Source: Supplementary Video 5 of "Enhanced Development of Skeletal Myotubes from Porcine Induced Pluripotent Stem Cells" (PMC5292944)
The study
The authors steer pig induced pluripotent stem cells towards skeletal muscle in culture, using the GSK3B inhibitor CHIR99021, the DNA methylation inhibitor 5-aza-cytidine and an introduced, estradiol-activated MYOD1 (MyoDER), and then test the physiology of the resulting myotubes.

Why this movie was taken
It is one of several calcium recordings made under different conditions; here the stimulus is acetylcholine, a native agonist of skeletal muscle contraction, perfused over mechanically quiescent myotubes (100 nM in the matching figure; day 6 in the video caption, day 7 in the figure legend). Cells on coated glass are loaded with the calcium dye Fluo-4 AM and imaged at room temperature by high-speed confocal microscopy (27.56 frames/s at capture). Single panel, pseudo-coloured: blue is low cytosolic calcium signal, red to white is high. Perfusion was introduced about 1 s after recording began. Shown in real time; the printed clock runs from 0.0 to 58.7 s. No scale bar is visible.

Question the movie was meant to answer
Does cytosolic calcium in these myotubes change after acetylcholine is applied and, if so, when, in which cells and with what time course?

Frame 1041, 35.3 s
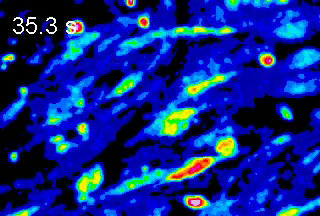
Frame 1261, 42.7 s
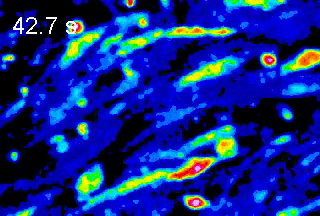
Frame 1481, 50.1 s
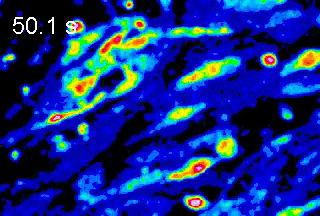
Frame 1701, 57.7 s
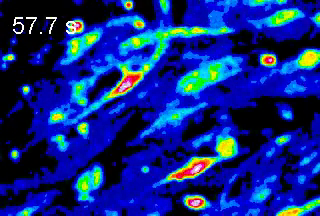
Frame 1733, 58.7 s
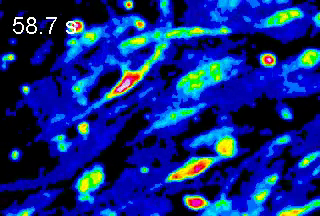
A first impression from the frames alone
Distant cells share beats while a cell lying between them keeps its own rhythm. Seen, from the notes: the upper-right cell joins weakly near 51 s, strengthens, and matches left-cluster beats within about 0.1 s across more than half the field, while the long thin upper myotube in between follows another rhythm. Inference: the link must bypass that myotube, through thin processes, a cell outside the field or under the focal plane, a shared pacemaker outside the field, or mechanical pull. The graded growth of the follower's response suggests a strengthening connection or rising excitability. Late network assembly during drug exposure is not addressed by the background.

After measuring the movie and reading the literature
Distant muscle cells beat together, bypassing a neighbour
In one recording of pig stem-cell muscle exposed to acetylcholine, a cell that lit up late followed 6 of 8 calcium beats of a group about 216 pixels away, skipping a muscle tube between them, and faint rises in it had already followed 7 of that group's previous 11 beats while it looked silent.

No blocker, dye transfer, voltage record or wider field exists here, so any link is inferred, from one follower cell in one recording.

Acetylcholine wakes these pig myotubes one by one. The reader noticed that a late cell at upper right shares beats with the left cluster while a thin tube lying between does not. The pixels support this. All six upstrokes of the new cell fall within 0.12 s of a left-cluster upstroke 216 px away; the tube matches two of six, as expected by chance. The shared rhythm is irregular, with a pause of 1.84 s in one and 1.85 s in the other, while the tube runs steadily at 0.96 s. Two of the eight left beats went without a clear answer, and several other regions partly share these late beats.

Six beats picked after looking are thin evidence, so I tested the preceding 15 s, when the cell looks silent. Faint rises rise above beat-free noise at 7 of 11 left beats, where about one is expected. The correlation exceeds every circular shift whichever start is chosen from 20 to 38 s, and the 20 best-matching of 259 distant blocks all lie in the left cluster. Nearby background is null, and removal of the top-edge cell, tube and vertical strip leaves r=0.48.

This changes the interpretation. The relation did not begin near 51 s. What grew, over four beats, was the size of the follower's response. Rising excitability of an already connected cell fits better than late assembly. At 28-36 s there is no relation, so a link formed near 36 s, or a follower still too quiet to show it, both remain possible.

The route is not seen whole. The follower continues into a thin process that curves to the top edge and follows the same beats. A common driver out of view stays possible because the lag, 0.037 s with SD 0.048 s, gives no direction. Clear pre-onset locking appeared in only 2 of 10 late-joining regions and not in the possible relay strip, so I claim no general rule and no stepwise chain.

Skip-over correlation is clear in the caffeine movie, weak in the spontaneous one and explained by pacing in the third.

The paper plots single-cell and mean responses and does not relate one cell's beats to another's. Synchronous firing and small passive potentials between partly fused myotubes are known from electrodes (PMC5095645; PMC6190753). What is left is a calcium case of a known kind.

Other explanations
(a) Shared driver outside the field feeding both groups, 22%: FOR, lags near zero, UR's process leaves the field, direction unresolved, several regions partly share late beats. AGAINST, UR follows a subset of left beats; not decisive.
(b) New link forming near 51 s (the reader's late assembly), 8%: FOR, growing response. AGAINST, locking already present in the preceding 15 s. Formation near 36 s is not excluded, since 28-36 s shows none.
(c) Chance or selection, 3%: AGAINST, held-out window above every shift, result independent of the start chosen.
(d) Light bleed or display artefact, 5%: AGAINST, background patches null; partial r 0.48 with the top-edge cell removed. Out-of-focus light from another part of a coupled myotube could still supply the faint rises.
(e) Mechanical pull, 2%: not tested; AGAINST, the tube does not entrain.

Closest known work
PMC5095645 (opened by passages), the nearest: cultured rat myotubes on electrodes fire in apparent synchrony over 0.8 x 0.8 mm, and subthreshold potentials in neuron-free cultures are attributed to passive spread between partly fused, coupled myotubes or at branch points. Same: synchrony and small subthreshold events. Differs: electrical, rat, no acetylcholine. Left as new: a calcium record of one silent cell, locked at 7 of 11 beats, joining over four beats with a skipped tube between.
PMC6190753 (opened by passages): muscle cultures move to chip-wide synchronous spiking over weeks, at about 0.2 m/s. Differs: days rather than seconds, no calcium.
PMC4672046 (opened): no match to synchrony or coupling words. PMC7712960, PMC5760720, PMC5593883: abstracts' openings only.

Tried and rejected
Same cell as at 20-36 s: no. Direction from lags: unresolvable. A general rule that late joiners are pre-locked: not supported, clear in 2 of 10. The diagonal strip as a pre-locked relay: not supported; I drop the stepwise-chain claim of my first draft. The mid-field cell as relay: 4/6, p=0.25, and no relation at 36-50.8 s. The vertical strip as relay: 4/6, p=0.18. The top-edge cell as sole source of the early rises: r falls from 0.37 to 0.09 after L80 is removed. Block clustering did not put UR and the left cluster together, though pairs 180-260 px apart above the null rose from 0 to 1.6%.

